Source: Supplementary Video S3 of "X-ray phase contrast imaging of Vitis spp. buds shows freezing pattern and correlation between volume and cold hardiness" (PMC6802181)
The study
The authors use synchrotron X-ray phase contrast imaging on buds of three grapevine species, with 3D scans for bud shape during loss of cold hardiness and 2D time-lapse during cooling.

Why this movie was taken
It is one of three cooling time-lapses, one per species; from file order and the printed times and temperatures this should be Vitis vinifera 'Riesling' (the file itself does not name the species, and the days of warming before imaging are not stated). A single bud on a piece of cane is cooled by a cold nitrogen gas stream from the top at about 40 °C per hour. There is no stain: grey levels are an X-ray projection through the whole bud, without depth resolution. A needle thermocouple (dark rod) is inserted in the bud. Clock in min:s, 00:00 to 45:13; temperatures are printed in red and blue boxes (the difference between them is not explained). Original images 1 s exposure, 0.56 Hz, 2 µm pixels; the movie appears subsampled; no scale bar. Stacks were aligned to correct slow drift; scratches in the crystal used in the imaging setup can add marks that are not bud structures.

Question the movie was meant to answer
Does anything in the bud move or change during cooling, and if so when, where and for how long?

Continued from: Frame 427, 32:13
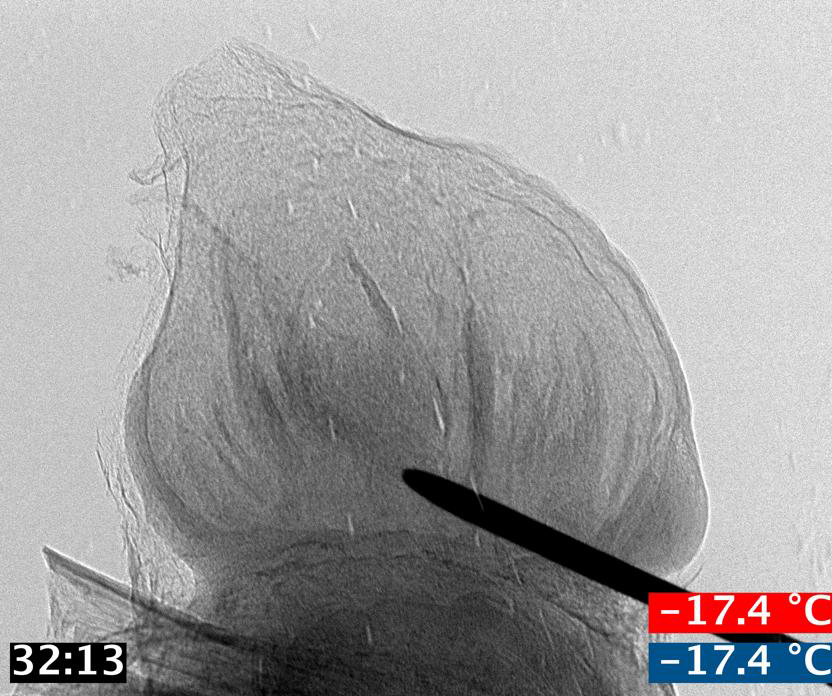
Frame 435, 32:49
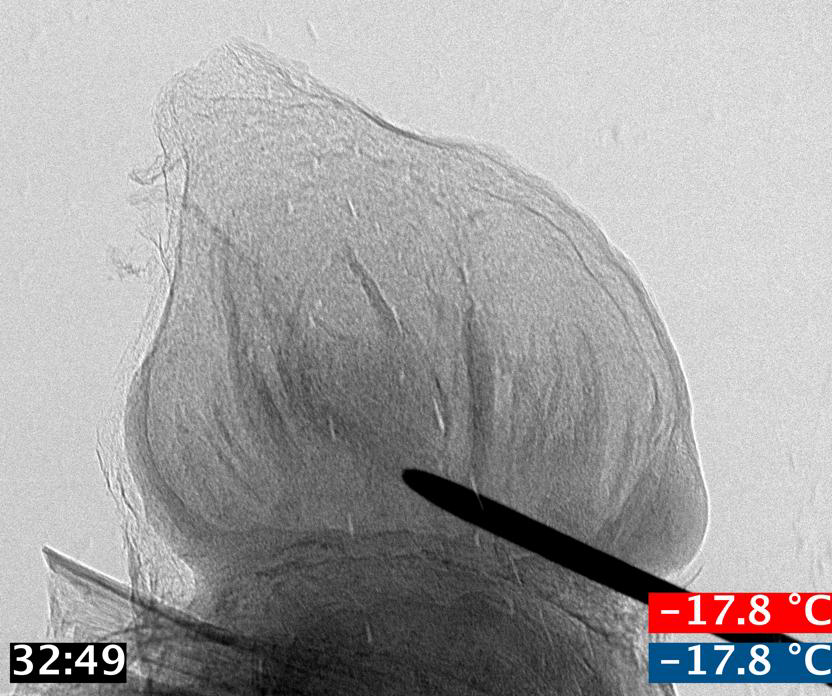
The bud still shows no displacement as it cools from −17.4 to −17.8 °C over 36 seconds, so the water in its primordia probably remains supercooled. The folded layers keep their spacing around the needle, the scale edge stays in contact with the body, and the fibres beside the upper flank hold their positions. Small differences in the grain of the inner tissue are no larger than the flicker between neighbouring frames, so they do not show ice spreading.

Cooling this slow should leave little temperature difference within the tissue itself. Heat crosses a millimetre or two of wet tissue in seconds to tens of seconds, during which the printed temperature falls only a few tenths of a degree at most, although the cane may keep the base warmer. If one part of the bud freezes before another, nucleation, solute content or barriers to ice would probably explain it better than a large internal temperature gradient.

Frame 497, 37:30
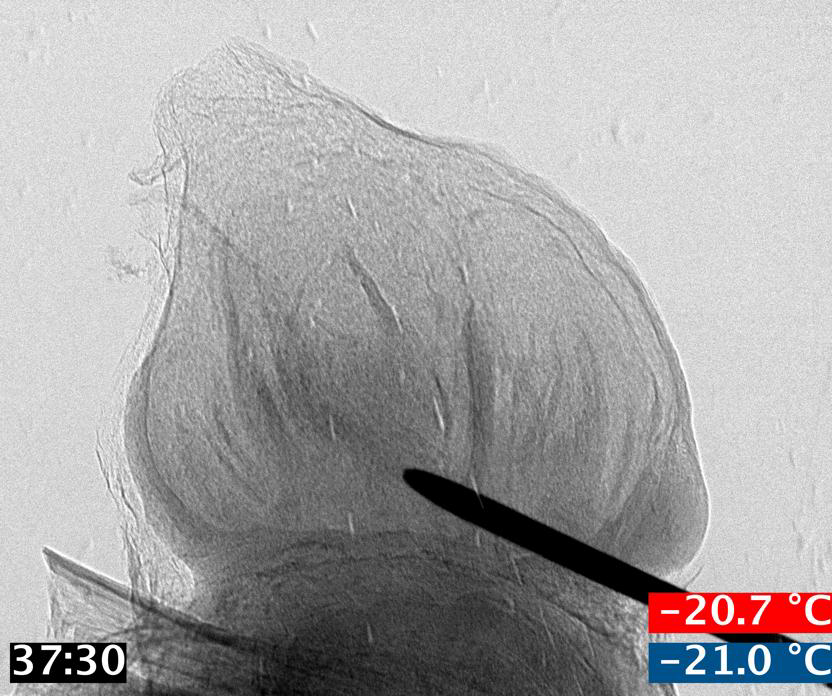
The centre of the bud froze suddenly at about 33:30, near −18.3 °C, and pushed its surroundings outward. The dense, dome-shaped core just above the needle tip, probably the primary shoot axis with its youngest primordia, expanded by somewhat under 1% in projected area within about half a minute. The folds around it moved up and to both sides, those above it compressed slightly, and the cane did not jump. From about 33:50 a second, smaller centre beside the needle shaft, probably a lateral bud, swelled as well. The rapid movement was largely over by about 34:10 and then slowed to a creep. The shifts are well under 0.2% of the bud's width, so single frames hardly show them.

Heat appeared at the same moment. Red rose from −18.3 at 33:30 to −17.5 °C at 33:57, 1.1 °C above blue, then fell again; the gap was 0.5 °C by about 35:00 and 0.3 °C at 37:30. This is a low-temperature exotherm. In buds of other trees such an event starts from a nucleus inside the bud, spreads within seconds and matches the killing temperature (PMC6521125), so the primordia probably froze inside their cells, though neither that nor death is visible here.

The bud's slow contraction also reversed: its outline has widened by nearly 0.1%, as expected if freezing continues while heat is removed. The earlier suggestion of one shared source for the readouts now looks wrong: red is probably the needle thermocouple and blue a reference.

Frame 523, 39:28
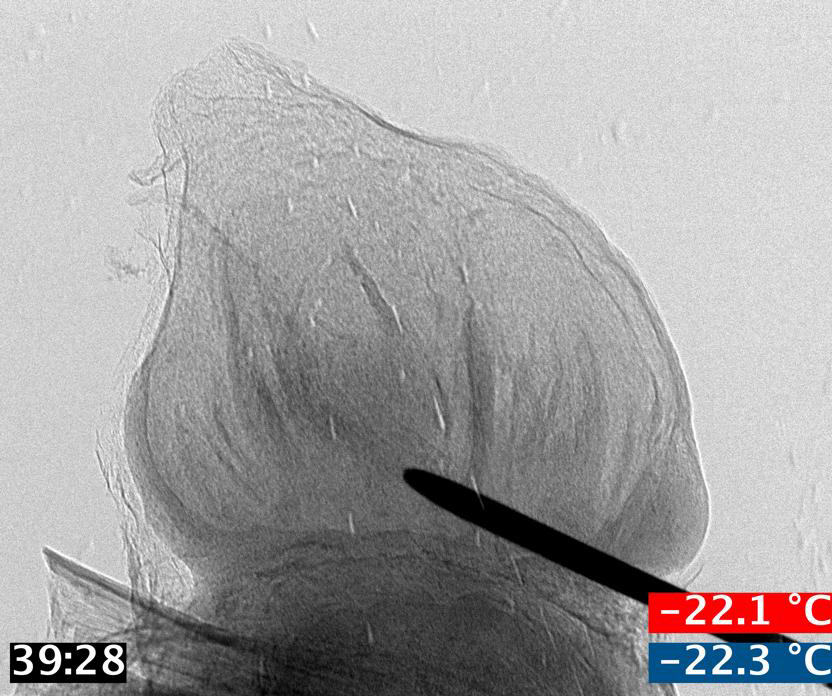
The bud is still expanding slowly after the burst of freezing near −18 °C. Its outline widens from nearly 0.1% to about 0.13% above its narrowest as the red readout falls from −20.7 to −22.1 °C. The movement is a gentle outward creep with no new abrupt step, so the scales stay closed and the folds keep their order. The swelling is no longer confined to the core: tissue toward the base of the bud and the lobe low on its flank also seem to take part.

This fits freezing that goes on after the first rapid phase. The latent heat released at nucleation lets only part of the water freeze at once; the rest follows as the gas stream carries heat away, each bit of ice leaving a more concentrated liquid. Red stays warmer than blue, but the gap slips from 0.3 to 0.2 °C, consistent with dwindling heat release, though the change is close to the rounding limit.

No second rise appears. A lateral bud may already have frozen during the first pulse, as the second centre of movement suggested; any other lateral bud could still be supercooled.

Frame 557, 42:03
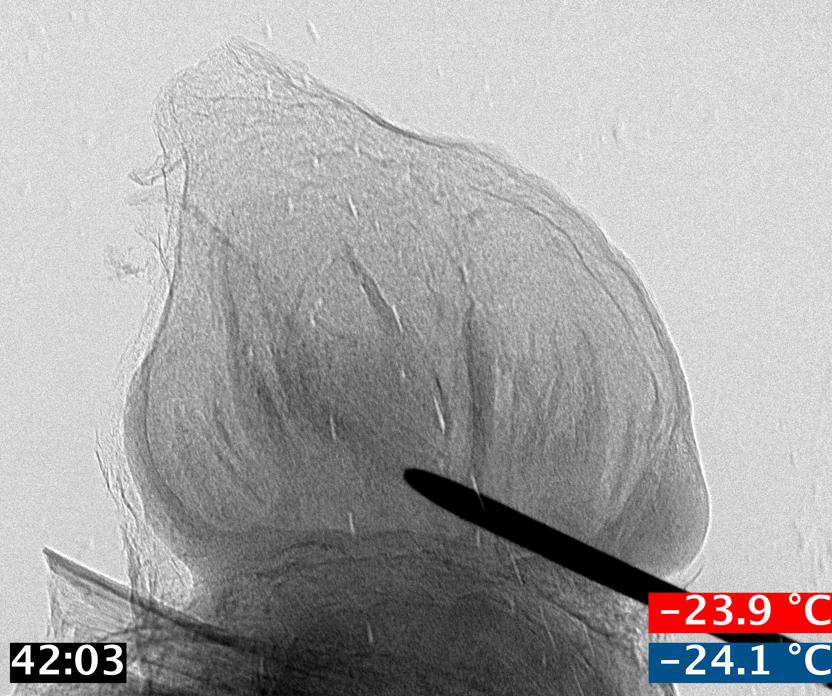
The bud keeps swelling slowly as it cools by 1.8 °C, from −22.1 to −23.9 °C on red, with no new burst of movement and no second heat pulse. Its outline is now about 0.19% wider than just before freezing, up from 0.13%, while the folds keep their order around the needle and the scales stay closed.

Continued freezing is the likeliest cause, since tissue that only cooled should contract, as this bud did before it froze. The source is less clear. If the core's sap began near 1 osmol/kg and mostly froze near −18 °C, further cooling would freeze only about 0.4% of its water per degree, which would probably give less expansion than is seen. Pockets that stayed supercooled, or water in scales and bud base, may therefore be freezing gradually; a slow mechanical relaxation is another possibility.

The thermal trace allows for this. Red remains 0.1–0.2 °C warmer than blue, alternating between those values from about 40:50, so any heat release is small and still fading rather than a fixed sensor offset.

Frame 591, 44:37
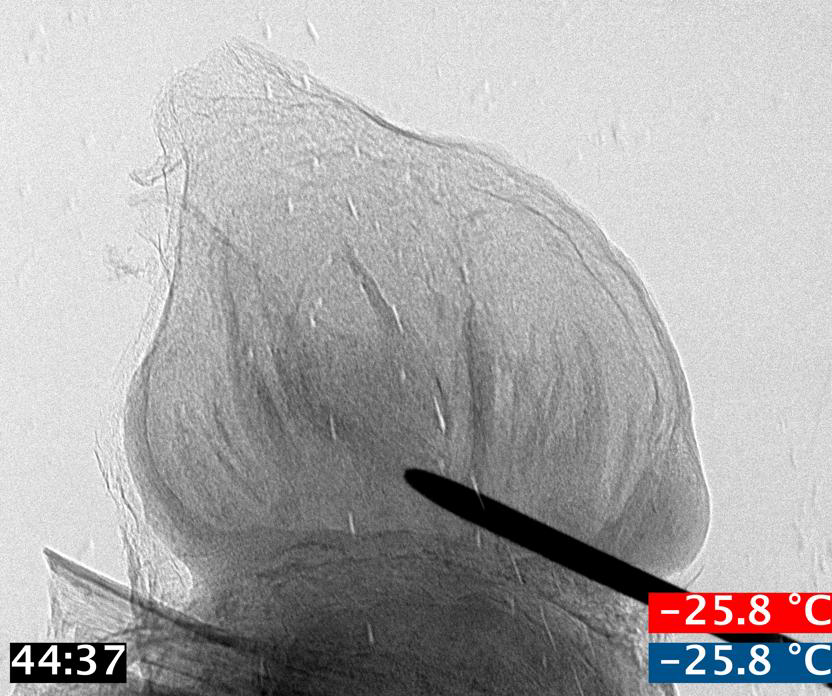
The bud goes on expanding slowly as red falls from −23.9 to −25.8 °C, and there is still no second heat pulse or abrupt movement. Its outline is now about 0.26% wider than just before freezing, up from 0.19%, which slightly more than undoes the whole contraction that came before. The swelling appears spread over the folds, the bud's base and the lobe on its flank, while the scales stay closed around them.

The tissue around the needle has meanwhile almost caught up with the reference. Red's excess is about 0.1 °C from 42:30 and first reaches 0 at about 43:15, then alternates between 0 and 0.1 °C, within rounding. Heat release near the needle is therefore probably nearly over, yet expansion continues. Ice may be growing slowly where the needle cannot feel it, in scales, base or isolated pockets, with its heat carried off as fast as it is released. Sap that freezes gradually with falling temperature would also release too little heat to register.

The movement shows where tissue is pushed, not whether ice lies inside or outside cells, and it cannot say whether the primordia died.

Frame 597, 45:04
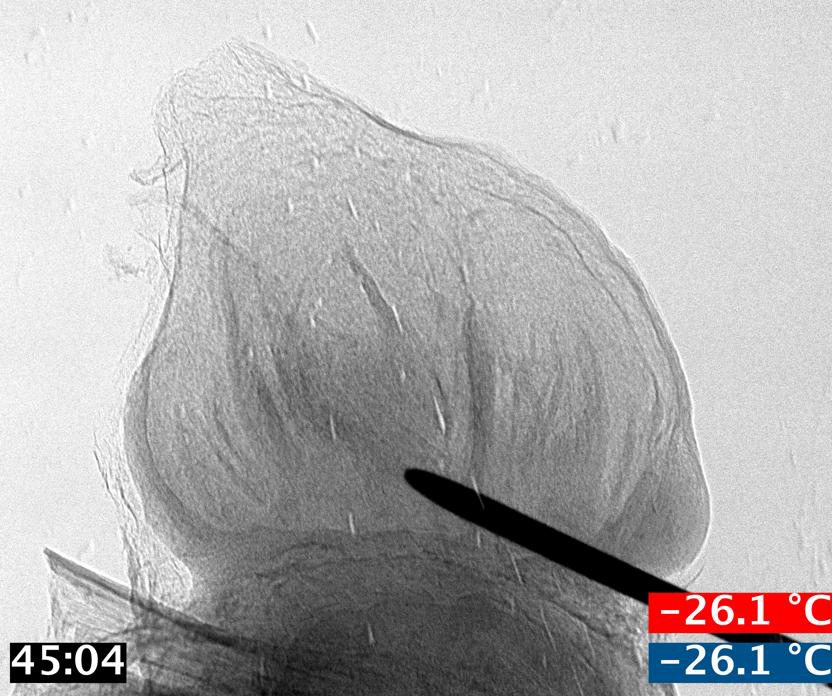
The bud shows no new freezing burst in these last 27 seconds, and any further swelling in so short a time is too small to separate from noise, because the image also brightens slightly here. The longer trend, a slow widening since about 33:30, has shown no sign of stopping. The scales stay closed and the inner folds keep their order as both readouts fall from −25.8 to −26.1 °C.

The readouts differ by at most 0.1 °C, so the tissue at the needle cools in step with the reference. Its earlier warmth was temporary, which favours heat released inside the bud over a fixed sensor offset.

The core thus supercooled to about −18.3 °C. It then froze in two stages: a rapid phase of about half a minute, seen both as outward movement and as heat, followed by a slow one. Red's return to the reference after nine to ten minutes marks the end of detectable heat near the needle, not the end of expansion. Tissue death remains unresolved, as does whether the second centre of movement froze from its own nucleus or from ice spreading out of the core.

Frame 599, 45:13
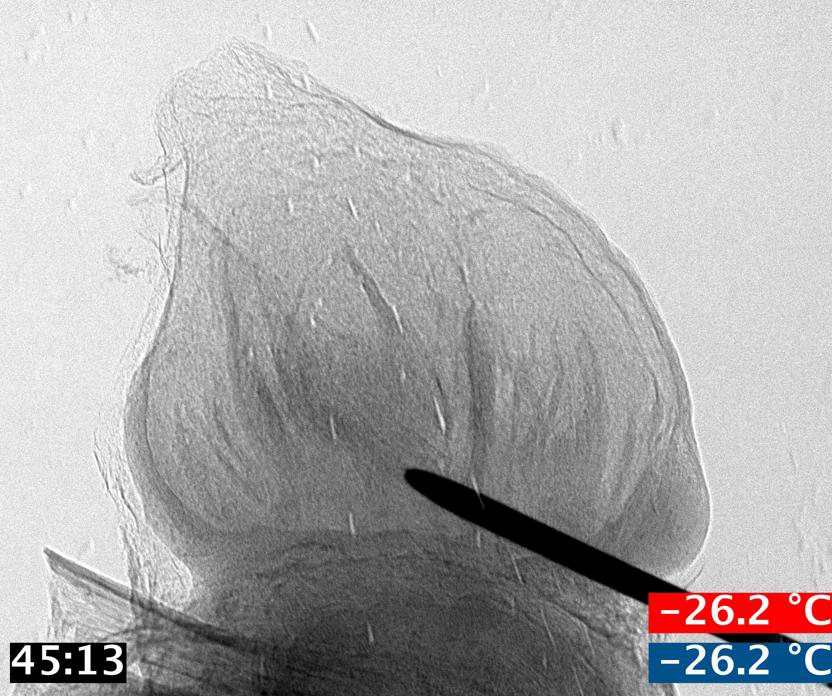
The bud ends the run without a further burst or heat release, both readouts falling from −26.1 to −26.2 °C. The scales stay closed and the inner folds keep their order. The readouts differ by 0.1 °C once and then agree again, which is only rounding. At the end the bud is roughly 0.3% wider than just before freezing, a little wider than when it was unfrozen at 4.3 °C.

The core has probably finished most of its freezing. What liquid remains there would be a thin, very concentrated sap, with ice holding the rest of the water. The swelling has not visibly levelled off, so some water elsewhere may still be freezing.

The first outward push came from the core rather than the cane or scales, which supports freezing of the primordia, although the projection cannot separate ice inside cells from ice between them. Tissue death would need thawing and a browning or regrowth test.

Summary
A grapevine compound bud, probably Riesling, keeps its folded leaf primordia inside scales on a cane cushion. From other work, such buds survive winter by supercooling, and the primordia usually die when they freeze. Here the bud cooled from 4.3 °C, passing 0 °C at about 06:21, with no local burst of movement or heat pulse until −18.3 °C. It only contracted slowly and evenly, by about 0.24% of its width, starting above 0 °C; thermal shrinkage or drying could explain this.

At about 33:30 the dense core above the needle tip, probably the primary shoot axis and youngest primordia, abruptly expanded and pushed the surrounding folds outward. A smaller centre beside the needle shaft, probably a lateral bud, followed from about 33:50. Red, probably the thermocouple, rose from −18.3 to −17.5 °C by 33:57 and stood 1.1 °C above blue. The rapid movement was largely over by about 34:10, but the bud kept widening slowly to the end at −26.2 °C, by roughly 0.3%. This is most likely freezing of supercooled primordia. In buds of other trees a comparable event starts inside the bud, spreads in seconds and matches the killing temperature (PMC6521125). The movie cannot show whether the ice was inside cells, or whether the bud died.

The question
Yes, something moves. When: a sudden start at about 33:30, within one frame (4.5 s) of the start of the heat pulse. Where: first the bud's core, with folds displaced up and to both sides, then a second centre beside the needle; the cane shows no jump. How long: about half a minute of rapid movement, then a slow expansion that has not stopped after more than eleven minutes. The heat signal near the needle fades sooner, reaching the reference by about 43:15. The shifts are well under 0.2% of bud width in the burst, so they are hard to see in single frames; comparing averages of frames just before and just after 33:30 shows them. An interval of equal treatment just before the event shows almost none. In the study's two other cooling movies a stronger burst of movement also appears; in one of them red jumps from −17.3 to about −9.9 °C at the same time.

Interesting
1. The core moved first and a second centre about 20 seconds later. Ice may have spread from one bud to the other, or each may have nucleated on its own at nearly the same temperature (low confidence either way). The secondary buds of other grapes often outlive the primary (PMC10889910), which makes near-simultaneous freezing worth checking. Faster imaging, with a thermocouple in each bud, would test it.

2. The bud kept expanding after the needle had stopped sensing heat. Residual sap in the core, isolated pockets, or water in scales and base may have gone on freezing gradually (moderate confidence that freezing contributes; slow mechanical relaxation could mimic it). Holding the temperature just after the burst would show whether expansion depends on further cooling.

3. No heat pulse or local movement appeared between 0 and −18 °C, where ice outside the cells often forms in other grape buds. The bud may have lacked nucleators, or ice in cane or scales may have been too distant or too small to register (low confidence). Infrared thermography of buds with and without added ice nucleators would distinguish these.

